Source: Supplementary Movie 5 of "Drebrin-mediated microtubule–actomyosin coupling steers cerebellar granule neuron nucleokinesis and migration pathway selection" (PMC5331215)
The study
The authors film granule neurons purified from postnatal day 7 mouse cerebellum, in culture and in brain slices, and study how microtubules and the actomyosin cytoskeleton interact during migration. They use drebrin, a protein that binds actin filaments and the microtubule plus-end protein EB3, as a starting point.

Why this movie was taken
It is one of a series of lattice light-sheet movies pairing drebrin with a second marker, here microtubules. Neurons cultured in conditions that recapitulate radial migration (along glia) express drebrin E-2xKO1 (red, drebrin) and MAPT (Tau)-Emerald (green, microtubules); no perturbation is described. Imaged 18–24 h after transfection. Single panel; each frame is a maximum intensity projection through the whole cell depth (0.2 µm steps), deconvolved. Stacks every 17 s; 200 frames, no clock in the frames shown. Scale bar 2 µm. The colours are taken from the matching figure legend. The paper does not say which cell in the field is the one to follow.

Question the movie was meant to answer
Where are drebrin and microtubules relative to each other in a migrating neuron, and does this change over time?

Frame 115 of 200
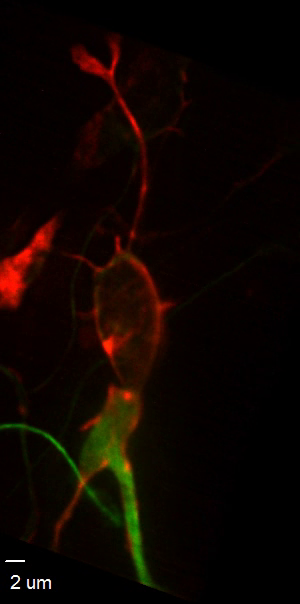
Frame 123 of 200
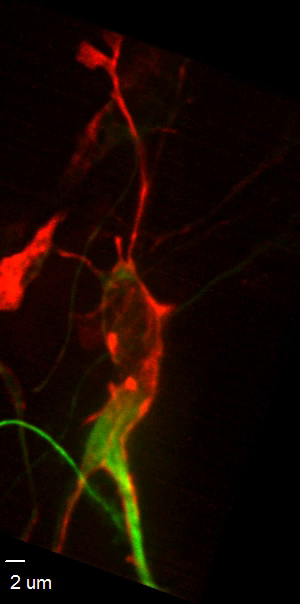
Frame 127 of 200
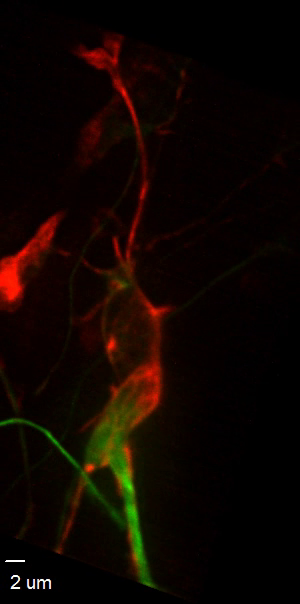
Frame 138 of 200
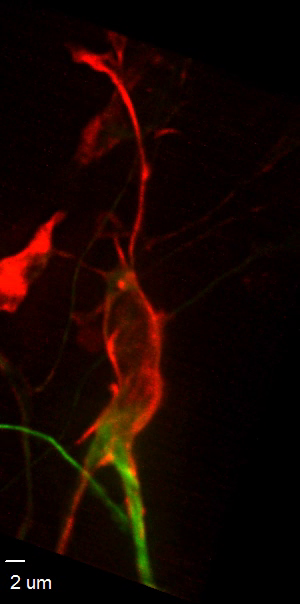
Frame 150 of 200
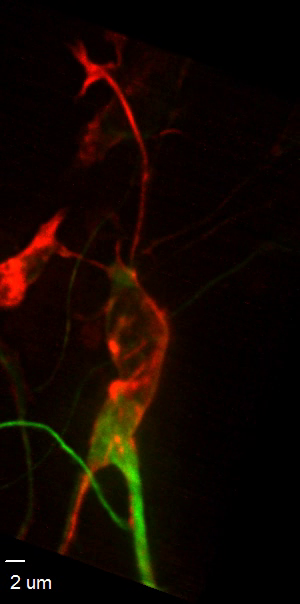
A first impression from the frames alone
The rear of the interior advances minutes before its front, so the step begins by shortening. The frames show the rear edge moving forward about 3.5 µm by frame 127 while the front stays near the neck. A Tau-containing pocket opens behind. Only then does the Tau-rich pool ahead retreat. A simple pull on the nuclear front should advance the front first or elongate the body. Rear-first shortening fits a push from behind, pressure, or a nucleus squeezed against a narrow neck, yet no strong sustained drebrin accumulation is seen on the rear edge at the start. Inference: force may come from the lateral cortex or from actomyosin lacking drebrin, or the true front is hidden under the cap.

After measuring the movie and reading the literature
Cell-body rear moves before its visible front
In one step of one migrating neuron the back of the probably nuclear interior moved about 3.7 µm forward before its visible front moved steadily, but the neck ahead began opening about 40-60 seconds after the rear started, and without a nuclear marker the true front may be hidden behind brighter cytoplasm.

This concerns one step in one granule neuron with no nuclear marker. The tests that would settle it, a nuclear label, z-sections and myosin imaging, cannot be run on this file. Whether the front truly stalled, and what force acted, remain untested.

The rear movement is real. The boundary between the dim interior and the tail pocket rests near 2.9 µm, then advances 3.7 µm in about four minutes from about frame 111; earlier advances of the same duration reached at most 1.5 µm. Drift and duplicate frames are excluded.

The front is ambiguous. At the strictest brightness level its sustained advance starts at frames 124-129 on 3 of 3 paths, some 3.5-5 minutes after the rear, which is what the first reader saw. Yet at that same level it jumps forward by frame 118 on 2 of 3 paths and then falls back. By eye, a dim notch enters the right side of the neck at frames 117-120 and is then covered by a brighter Tau- and drebrin-containing wedge. The simplest reading is masking, because a maximum projection shows bright cytoplasm over a dim body; a real retreat is not excluded. The front baseline was also noisy by up to 2 µm.

The neck was not a fixed barrier. It had widened from about 1 to 2.3 µm before the step, and its right wall moved outward from frames 113.5-115, 38-60 seconds after the rear on matched fits and up to about two minutes on a wider one. It narrowed again near frames 150-160. Later a dim lobe grew beyond the old neck.

Histone-labelled nuclei offer a coarse test. In 2 of 2, front and rear velocities correlate best with no lag at two-minute sampling. Of 12 steps, 6 were rear-biased, 4 front-biased and 2 equal; three large steps shortened from peak, one of these re-lengthened, and another step lengthened. A general rear-first rule is not supported; occasional rear-biased shortening is.

Drebrin did not rise at the rear, rose nearly threefold at the neck, and rose modestly along the right wall. The last fits the first reader's idea of lateral force, though that wall had been almost as bright earlier.

The source paper shows this cell in Figure 2c without measuring edges. Rear squeezing in other neurons, and pulling and rotation in granule cells, are already reviewed, and widening of the process base before translocation is reported. What remains new is the timing in a single step. I favour an ordinary squeeze through an opening neck, at about 55%.

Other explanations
1. True rear-first compression with a stalled front, from a rear or lateral push or pressure (about 27%). For: strict front onset late on 3 of 3 paths; rear leads the neck wall; lateral right-wall drebrin rises at 115-117; in 6 of 12 labelled-nucleus steps the rear gains more (Movie 10 from frame 9: rear 4.1, front 1.3 µm after 4 min). Against: early front jump on 2 of 3 paths; no rear drebrin rise; no delay in 2 of 2 labelled nuclei; 4 of 12 steps front-biased. Myosin was not imaged.

2. Rotation or changing projection of an asymmetric nucleus (about 15%). For: rotation of granule cell nuclei is reported, as reviewed in PMC7080992. Against: the rear shift persists and a lobe fills beyond the neck. Not excluded.

3. Drift, flicker or spliced frames (about 3%). Against: checks.

Elastic release from the tail could act within the main reading or rival 1 and is not counted separately. For: 3 large H2B steps shorten from peak (13.6 to 11.1, 14.6 to 11.3, 16.4 to 12.3 µm). Against: the second re-lengthened to 13.3 µm; Movie 16 step 15 lengthened from 13.0 to 14.8 µm; no stretching before the step was measured in this cell.

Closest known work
Nearest opened: PMC7080992 (passages), a review of nuclear translocation in neurons. Same: it describes rear actomyosin squeezing the nucleus forward in SVZ and MGE neurons (citing Schaar and McConnell 2005; Bellion 2005; Martini and Valdeolmillos 2010), and front myosin IIB with pulling and nuclear rotation in granule cells. Left as new: only the timing of rear, neck and visible front in one granule cell step.

PMC4289176 (opened, passages): granule neurons; the proximal leading process widens before somal translocation. Same widening; no nuclear edge timing in the passages read.

PMC5331215 (source, opened in passages): same cell, edges not measured.

PMC11338266, PMC7480866, PMC6627020 (not opened; search openings only): push, pull, rear squeezing and nuclear recoil in confined non-neuronal cells or models. PMC11310688 (not opened): kinesin-1 and dynein at the granule cell nucleus.

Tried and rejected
The loose red-threshold mask included haze; its widths are not used. Total dim-area and centroid change-points gave about frame 102 in most cases because of a mask jump; rejected. Dim area below the neck starts at 112.5, 114.5 or 122.75 depending on threshold, so it does not settle the timing. Front fits at 35% and 50% are uninformative because of bright blobs and overlay.

The H2B test uses one nucleus per movie, 2 min sampling, positions along the image vertical and steps picked by displacement. In Movie 16 the neighbouring lags were 0.35 (front earlier) and 0.25 (rear earlier), so it slightly favours front-first if anything. Late Movie 16 steps (29, 36) may be affected by a bright green object crossing the nucleus; both are among the 6 rear-biased steps. A folder other16 that I had not opened was listed and its first frame was read by the script; it was not used.

